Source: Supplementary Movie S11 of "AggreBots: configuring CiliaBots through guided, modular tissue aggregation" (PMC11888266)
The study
The authors merge spheroids of human airway basal stem cells (CiliaBot building blocks, CBBs) into larger ciliated tissues (AggreBots), and test how shape and the placement of active cilia affect movement. CBBs come from non-diseased donors (ND) or from cells with CCDC39 mutations causing primary ciliary dyskinesia (PCD), whose cilia are immotile.

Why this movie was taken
It shows a hybrid AggreBot made from one ND and one PCD CBB, for comparison with an all-ND pair (Movie S10). Mature bots (21–28 days) move freely in medium in a flat-bottom 96-well plate, under transmitted light, with no fluorescent marker. The two panels appear to show the same recording: left, plain; right, with the tracking overlay. The overlay draws the centroid path and, every 30 s of video runtime, the major axis: green marks the end with motile cilia, red the end with immotile cilia. Recorded at 5 frames per second; playback speed and total real time are not stated. No clock or scale bar is visible in the frames supplied.

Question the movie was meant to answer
How does an AggreBot with one ND and one PCD half move and turn across a flat surface?

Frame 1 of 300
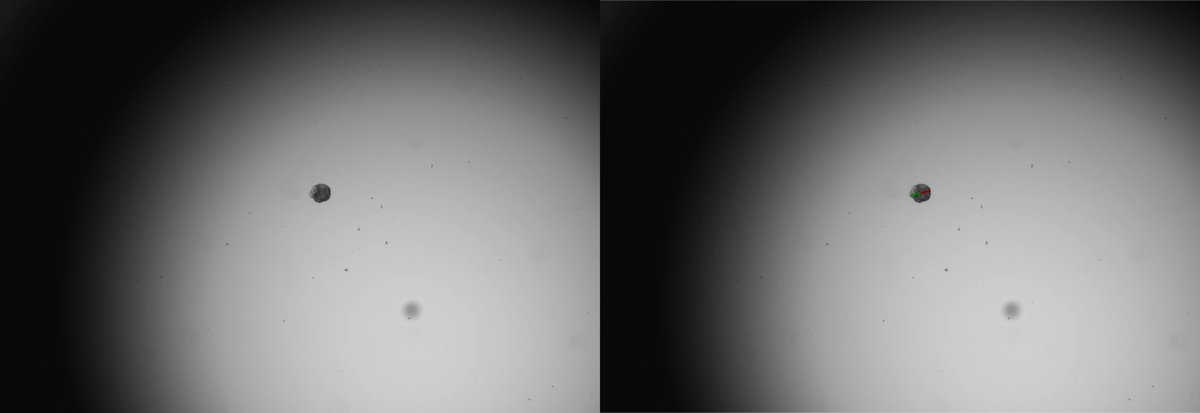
This AggreBot is a living swimmer built from human airway epithelium: one non-diseased spheroid fused to one carrying CCDC39 mutations. In airway tissue generally, basal stem cells give rise to multiciliated cells, whose axonemal dyneins use ATP to slide microtubule doublets and bend each cilium. Facing outward on a spheroid, beating cilia push against the medium and the nearby well floor, so the tissue itself is driven along. CCDC39 works with CCDC40 as a ruler that sets the 96-nm repeat along the doublets. Without it, inner dynein arms and the nexin–dynein regulatory complex fail to attach; patients' cilia are stiff and beat ineffectively [PMC11274998]. The PCD half should therefore add drag and little or no thrust.

The experiment asks what this one-sided drive does. Thrust along the long axis would carry the bot forward or backward, whereas off-axis thrust would also turn it.

At the start, the two building blocks form one compact body, only about 10–15% longer than wide, with no obvious cleft, consistent with thorough fusion. A pale, lobed bump protrudes at one end, and the overlay marks that end as motile. The bump is a useful landmark for rotation, but the tissue alone does not show which half is which. Individual cilia are not resolved, and no path has accumulated, so this frame cannot yet show whether they are beating.

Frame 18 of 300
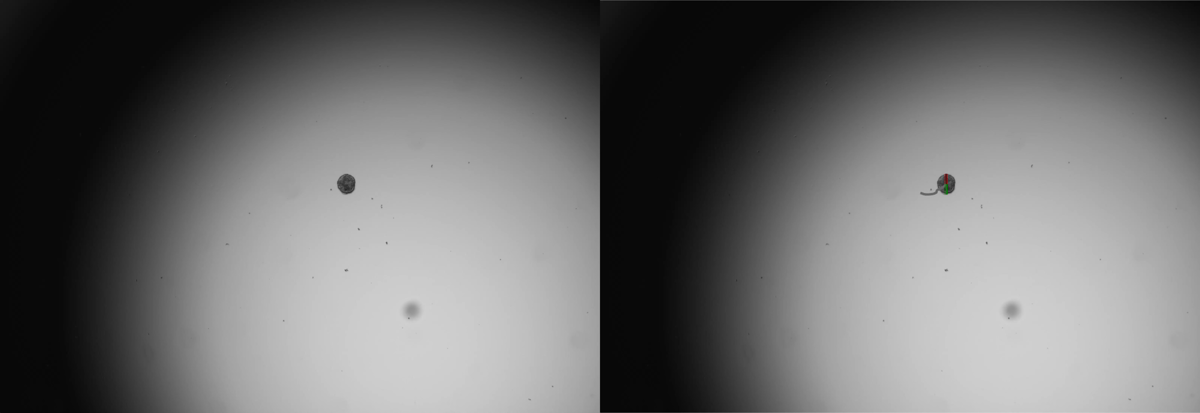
The cilia on the ND half are probably driving the bot, and the tissue abruptly changes posture as it goes. For the first dozen frames it swims with the pale bump trailing, the body turning counterclockwise by about 4–5° per frame. Its speed then dips by roughly a fifth, and between frames 12 and 13 the bump vanishes from the outline and the visible surface pattern changes without any jump in position. The simplest reading is that the body tips or rolls, carrying the bump above or below the rest of the tissue.

Afterward the bot moves about a quarter faster than at the start and turns only half as fast. Over the whole interval it covers about 1.4 body diameters; the path turns by roughly 50–60° and the body a little more, leaving the PCD end about 50° to the inside of the direction of travel.

At this scale viscosity dominates, so sustained movement needs continuous force, and speed follows force and drag at once. Tipping would aim the same ciliary patches differently against the floor, which could explain faster, straighter travel without any change in beating. The beating itself is unresolved, so a change there remains possible. Settled debris stays put, which excludes a flow strong enough to carry the bot, but not a weak one.

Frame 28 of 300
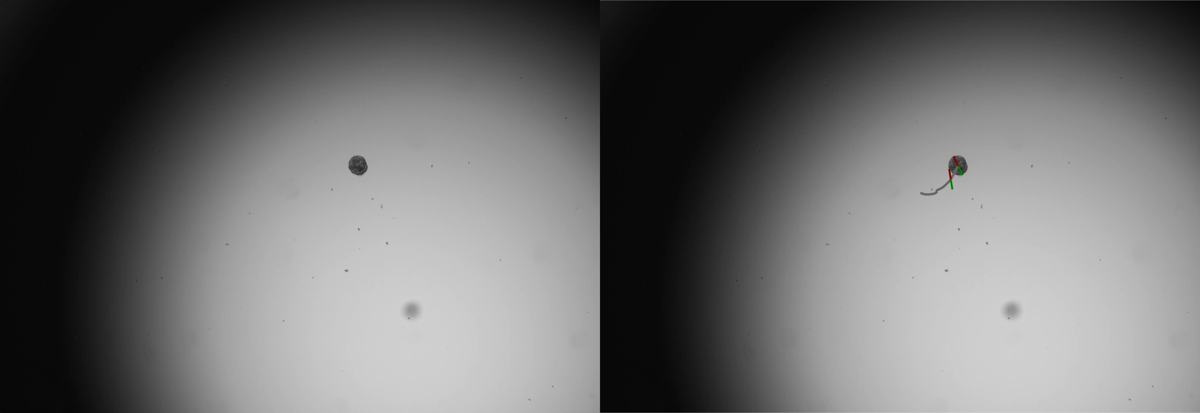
In its new posture the bot swims fast and fairly straight, so the active cilia deliver steady net force. It covers about one body diameter at nearly constant speed, about a quarter faster on average than over the previous interval, because it stays in the faster posture throughout. The path and the body axis both turn counterclockwise by about 25°, less per distance than before, although an axis fitted to such a round body is imprecise.

Because body and path turn together, the PCD end stays about 45–50° to the inside of the direction of travel and the tissue moves obliquely. The ND half only partly trails, so net force has a substantial sideways component relative to the long axis. The pale bump remains hidden, and the visible surface pattern turns as a rigid body with no sign of further tipping. Uneven ciliary patches or beat directions on the ND half could give both the oblique force and the torque. Passive drag from the PCD half or floor contact may also contribute; these frames cannot separate them.

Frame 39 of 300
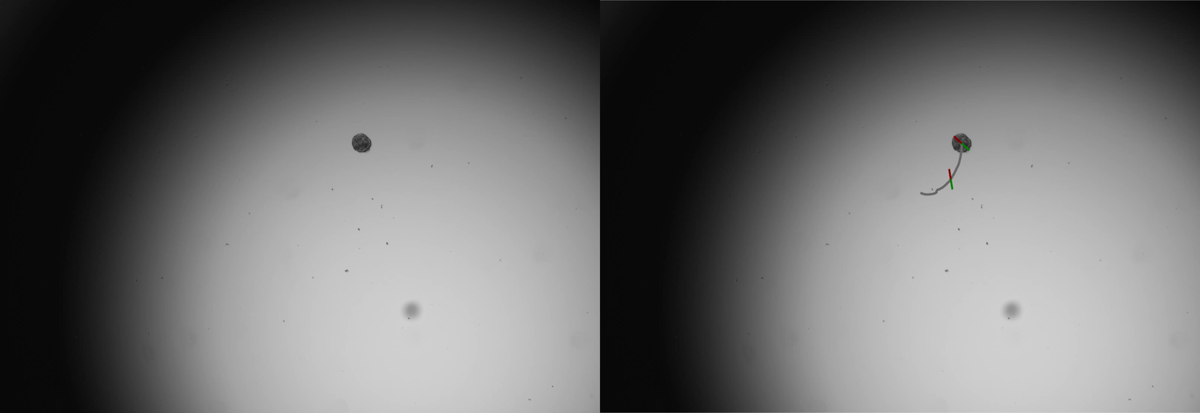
The bot holds its fast, oblique swim, with the ND cilia delivering fairly constant force. The tissue moves a little over one body diameter in nearly even steps, so there is no sign of the drive stalling or surging. Its path bends gently counterclockwise by just over 20°, and the body axis turns by about the same amount, though its angle is uncertain on so round a body.

Because path and body turn together, the PCD end stays about 45° to the inside of the travel direction. At low Reynolds number, propulsion fixed relative to the tissue gives a constant oblique heading and a steadily curving path. The bump is still almost hidden, with only a trace of pale tissue at the rear rim by the end, so the body has kept nearly the same tilt. A stable, off-axis arrangement of cilia on the ND half would probably do this, although floor drag could still add torque. The beating remains unresolved.

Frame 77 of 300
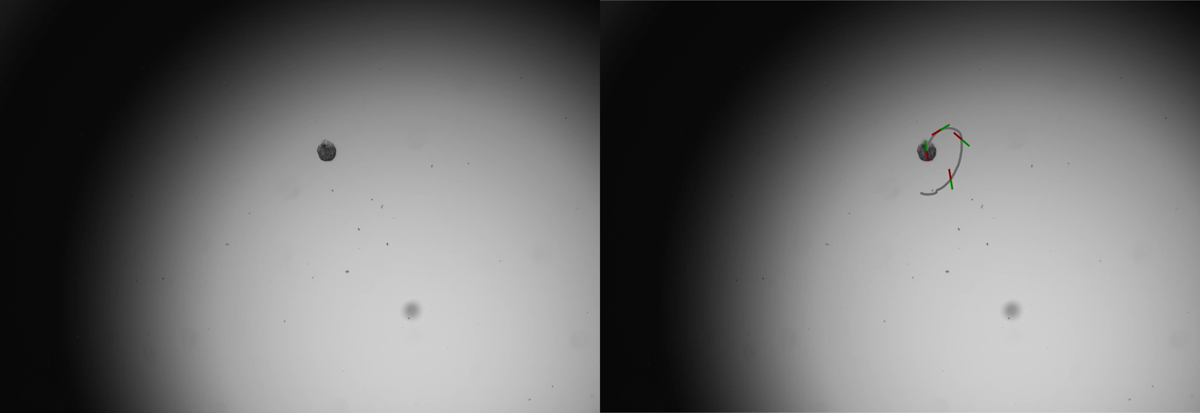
The bot's fast, oblique posture ends, and the ND cilia now drive it through a tight counterclockwise U-turn. Between about frames 40 and 50 the pale bump emerges at the rear rim, speed falls by about 40%, and the path swings by roughly 60° while the body turns much less. The PCD end is left almost straight ahead instead of about 45° to one side. These changes come together, so the tissue has probably tipped again, bringing the bump out to the trailing edge.

The tissue then speeds up again, though not to its earlier pace, and the body turns at about 4° per frame, nearly twice the rate before the change. Over the whole interval it covers nearly three body diameters while its heading turns by about 170° and the body by about 150°.

The bump stays at the motile, trailing end and swings with the body, confirming rotation independently of the overlay axis. With negligible inertia, slower travel with tighter turning means that the balance of ciliary force and torque against drag has shifted. Re-aiming fixed ciliary patches, or changing their distance from the floor, could do this. Changes in beating could too, but the cilia remain unresolved. The bump could be a ciliated lobe or loosely attached material.

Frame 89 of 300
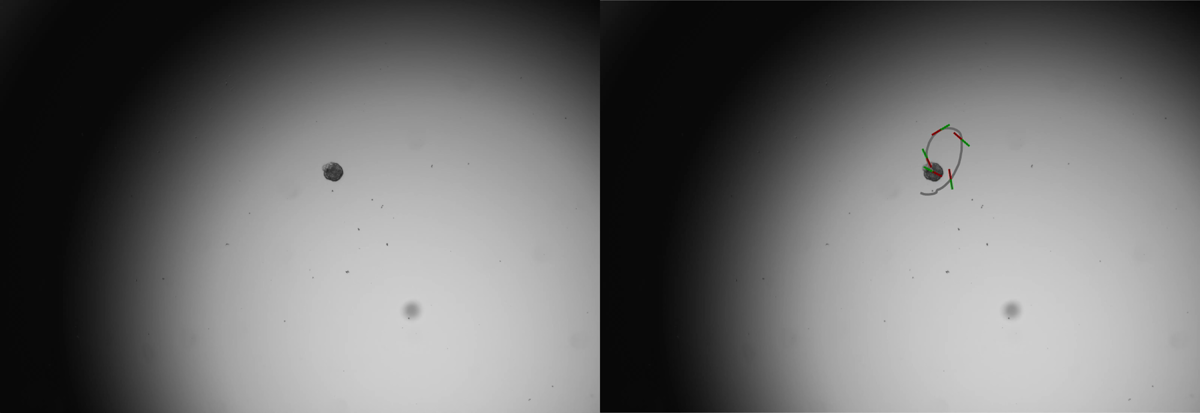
The ND cilia now drive the bot in a steady forward arc, with the PCD end leading and the active half pushing from behind. The tissue covers about one body diameter in nearly equal steps, faster than during the U-turn. Its heading turns another 40–45° counterclockwise, a gentler curve per distance than the U-turn, bringing the path close to completing a loop.

The paler bump stays at the trailing, motile end and swings with the overlaid axis, which turns by about 50°. The PCD end points roughly 25–30° to the inside of the curve. Even speed with continuous turning suggests that ciliary force and torque are again nearly constant. An off-centre or unevenly aligned ciliary field on the ND half, with the PCD half as passive drag, would probably produce this circling.

The bump is prominent throughout, so the body keeps the bump-out posture it took up during the U-turn. The bump's identity and the ciliary beat remain unresolved.

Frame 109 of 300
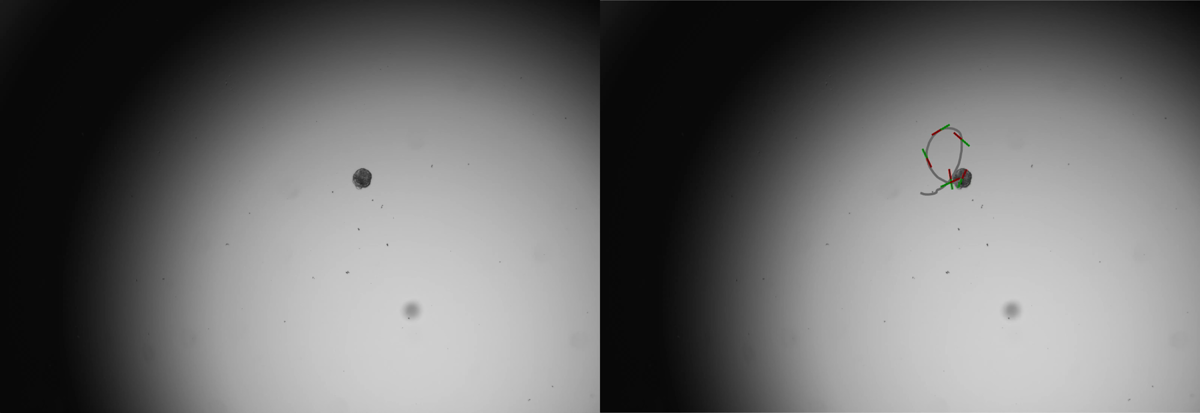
The ND cilia carry the AggreBot through the close of its first loop and out across its earlier track, covering about 1.6 body diameters without a pause. Its heading and its body axis both turn counterclockwise by roughly 90–95°, and the paler bump at the trailing, motile end swings by about as much. Body and path therefore turn together, and the PCD end stays about 30° to the inside of the curve.

The drive is not quite even: speed falls by nearly a fifth over the interval, while turning per distance increases. The body's own turning rate rises only slightly, so much of the tighter curve comes from covering less ground for each degree turned. The bump also becomes less prominent as the bot comes round, perhaps through slight tilting, although oblique lighting could contribute.

Turning in one sense for a whole loop fits a built-in asymmetry, probably off-centre or unevenly aligned active cilia on the ND half, with PCD drag or floor contact possibly contributing. The bot leaves the old loop instead of retracing it, so something besides a fixed force and torque also shapes the path.

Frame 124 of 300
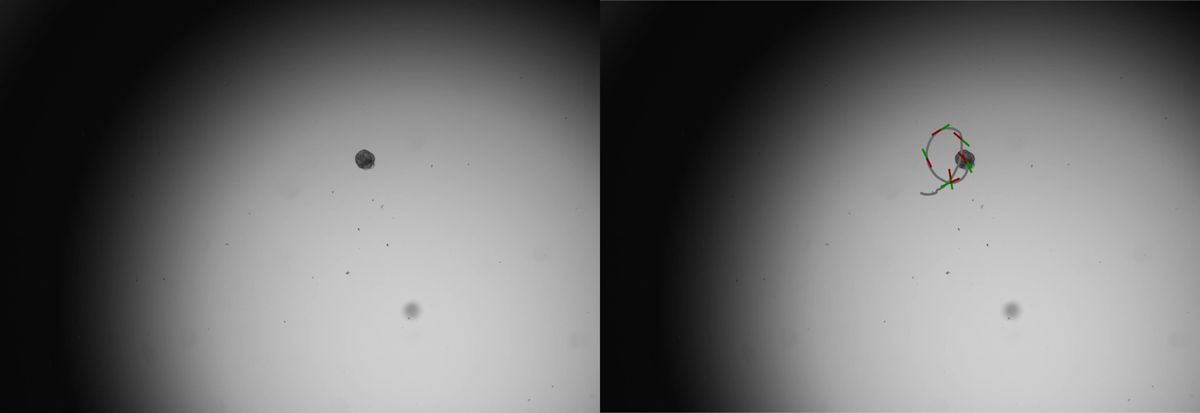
The ND cilia carry the AggreBot through its tightest sustained arc so far, at a lower speed. The tissue travels about one body diameter in fairly even steps, roughly a fifth slower than over the last interval, while its heading turns about 80° counterclockwise. The body turns at about the same rate per frame as before, so the arc is tighter mainly because the bot covers less ground for each degree of rotation.

The paler bump stays at the trailing, motile end but barely protrudes. The PCD end still leads, and its angle to the inside of the curve falls from nearly 30° to about 15°. Propulsive force and torque are still carried round with the tissue, probably by an off-centre or misaligned ciliary field on the ND half.

The slowing has several possible causes. The bot is now travelling nearly opposite to its faster stretch in the first loop, so a weak current or a slightly sloping floor could hold it back. A small tilt, changed floor contact or weaker beating, which is unresolved, could do the same. The bot is heading back toward its first loop.

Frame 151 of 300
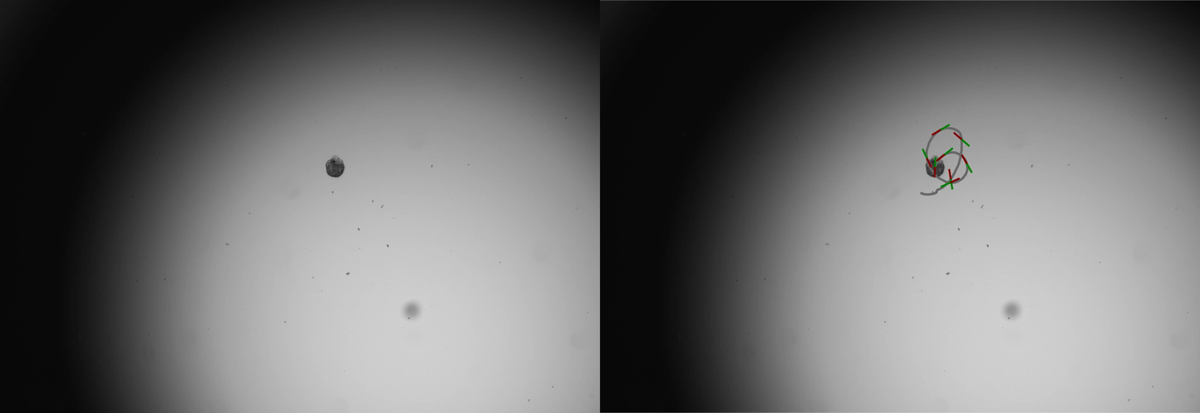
The ND cilia keep the AggreBot circling counterclockwise, now carrying it across the inside of its first loop to the far side. The tissue covers nearly two body diameters without pausing while heading and body axis both turn by about 130°. Speed climbs steadily by about a quarter as the bot comes round, and the curve opens, with less turning per distance than in the last arc.

The pale bump on the motile end swings with the axis, independently confirming body rotation, and protrudes more and more as the bot speeds up. The PCD end leads about 15° to the inside of the curve throughout, so body and path are turning together.

A second, overlapping loop turning the same way strengthens the case for a bias carried by the tissue, probably an off-centre or misaligned ciliary field on the ND half. The bot slowed while heading one way across the well and speeds up as it turns back, which would suit a weak, steady push from a current or sloping floor added to constant swimming. Tilting that changes with heading, or altered beating, still unresolved, is also possible.

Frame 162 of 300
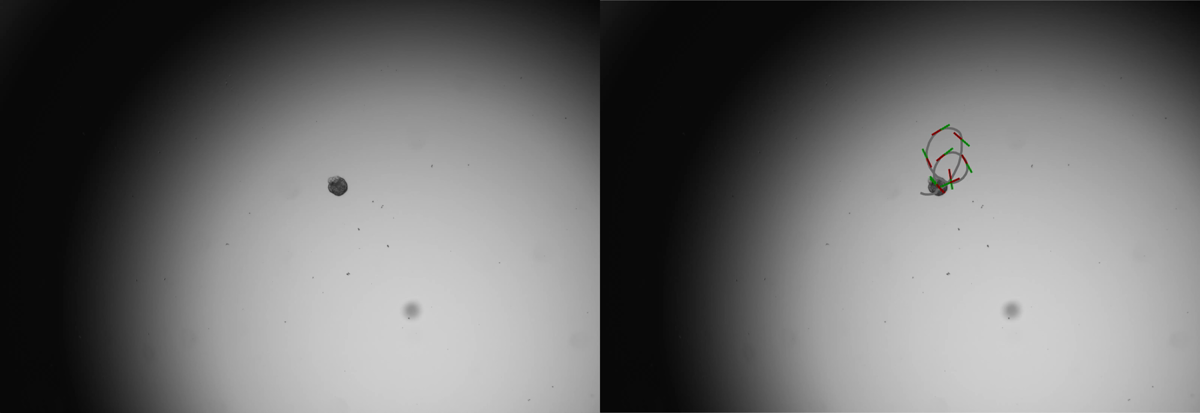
The ND cilia keep pushing the AggreBot from behind, carrying it down the far side of its second loop and back toward the track it laid down near the start. The tissue covers about 0.9 body diameter, about a tenth faster by the end, and is now back at the speed it had at the same point of its first loop. Heading and body axis both turn counterclockwise by nearly 50°, somewhat less per distance than over the last stretch.

The pale, lobed bump stays at the trailing, motile end and is again as prominent as at the matching point of the first loop. The PCD end stays about 15° to the inside of the curve, so body and path turn together. Thrust and torque from an off-centre or misaligned ciliary field, fixed in the tissue, would give this coupled turning.

Speed, curvature and bump profile have now each gone through one cycle per turn. That ties them to the direction the bot faces in the well more than to random changes in beating. A weak current, a sloping floor or heading-dependent tilt could each do this, and oblique lighting may exaggerate the bump.

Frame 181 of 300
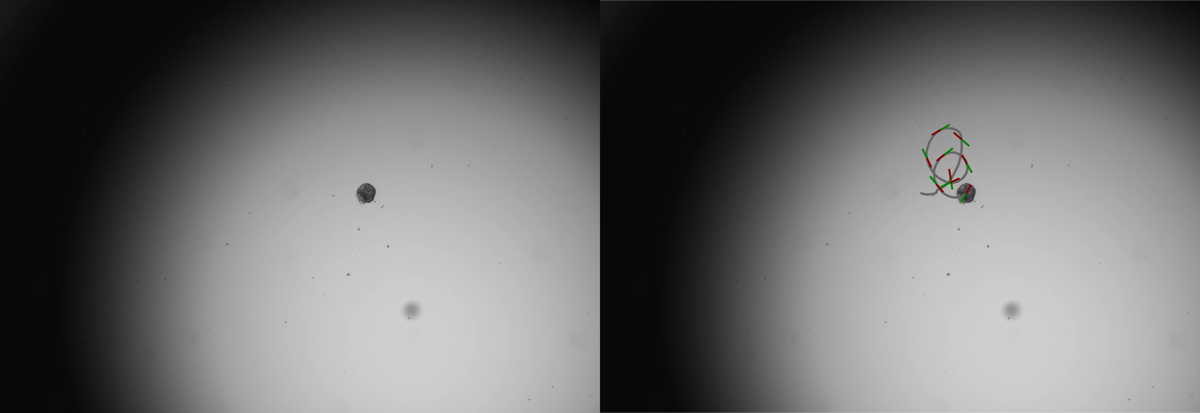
The ND cilia carry the AggreBot around the bottom of another counterclockwise turn and past its earlier track. The tissue covers about 1.6 body diameters while its heading turns by roughly 100°, slowing by about a tenth toward the end. The body axis turns by slightly more, so the PCD end drifts from about 15° to about 25° inside the curve. Both the slowing and the shrinking of the bump repeat what happened at this part of the first loop, so the same heading again brings the same change.

A particle lying in front of the PCD end is overrun by the tissue and comes out beside the trailing ND end, shifted about 0.15 body diameter along the direction of travel. It then stays put. It was already on the floor, so the bot did not shed it, and it is not firmly stuck. Contact or flow close beneath the tissue probably moved it. A second particle at the leading side holds its place until the flank almost touches it.

Stationary floor particles exclude a strong current near the floor, but a weak current higher up could still push the bot.

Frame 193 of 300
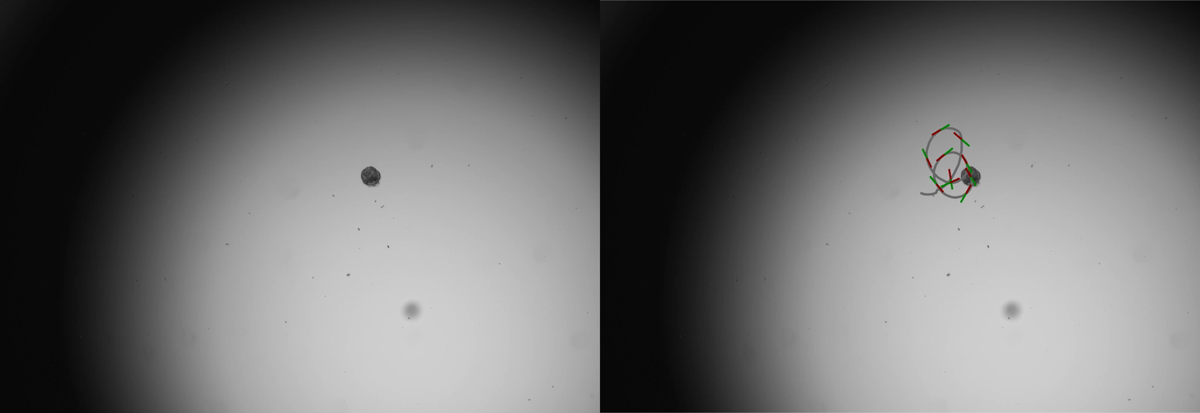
The ND cilia continue to push the AggreBot from behind, turning it out of the bottom of its third counterclockwise circuit and back toward the side of its earlier loops. The tissue covers just under 0.9 body diameter while its heading turns by about 65–70°, more per distance than over the last stretch. It slows by about another tenth, so the slowing that began at the end of the last interval continues, as it did at the same heading one loop earlier.

The pale bump stays at the trailing, motile end but shrinks against the rim. The body turns about as far as the path, and the PCD end stays roughly 20° to the inside of the curve. A small, persistent offset is what a fixed, off-centre or misaligned ciliary field would produce at low Reynolds number. The repeating slow phase is better explained by a steady outside push, or by tilt that depends on heading, than by random changes in beating, which remains unresolved.

A particle beside the bot's flank is nudged about 0.1 body diameter along the direction of travel as the tissue brushes past, then stays where it is left. The effect reaches only very close to the surface.

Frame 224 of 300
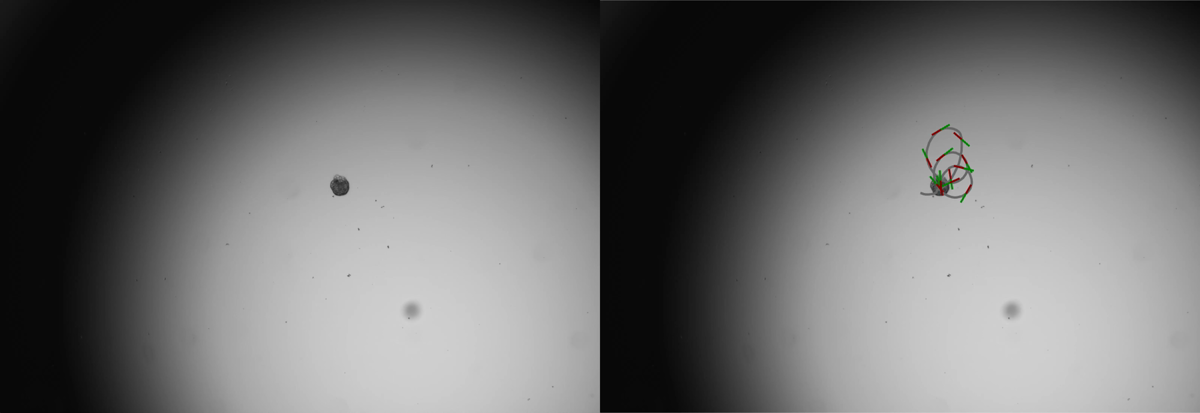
The ND cilia keep driving the AggreBot through a counterclockwise arc, over the top of its third circuit and back toward where its track began. The tissue covers a little over two body diameters while heading and body axis both turn by about 160°. The arc is tightest in its slow first part; speed then rises by about a tenth and the curve opens, as on the previous circuit.

The pale bump trails throughout, and the PCD end stays roughly 15–20° inside the curve, strengthening the case for force and torque fixed in the tissue, probably from an off-centre or misaligned ciliary field. The bump grows more prominent while the curve is opening, not while it is tight. If the bump reports tilt, tilting it outward therefore goes with faster, straighter travel. Heading-dependent lighting could also change its appearance.

By the end, the leading PCD end lies beside a particle that does not visibly move. That fits weak flow from immotile cilia, but flow from any cilia may be too local to reach it.

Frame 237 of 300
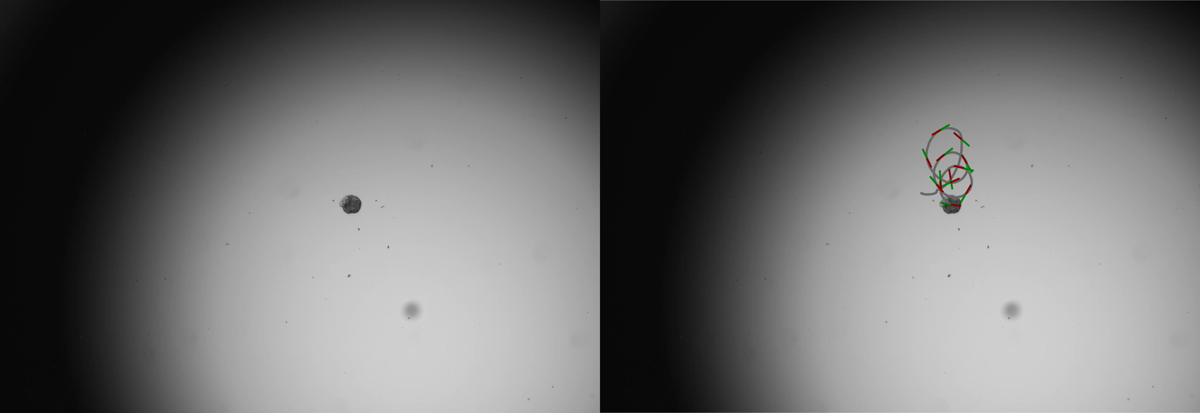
The ND cilia swing the AggreBot counterclockwise again, pushing it beyond the near side of its earlier loops, so its circuits drift across the floor. The tissue covers about 1.1 body diameters, roughly 15% faster than over the last arc, while its heading turns by about 60–65°. This is the fast, gently curving phase of the circuit, reached at nearly the same heading as in both earlier loops. The circuits are displaced roughly along this same direction. A weak current or a sloping floor acting along it would explain both the fast phase and the drift.

The bump still trails and stays prominent, and the body turns slightly more than the path. The PCD end leads about 20° to the inside of the curve. The tissue shows no abrupt change of posture.

The bot passes over the nearby particle and leaves it shifted by almost a quarter of a body diameter along the direction of travel, as it did with this particle on its previous circuit. It then stays put beside the departing ND end. Movement only while the tissue is on top of it suggests contact or flow close to the surface; the frames cannot separate these.

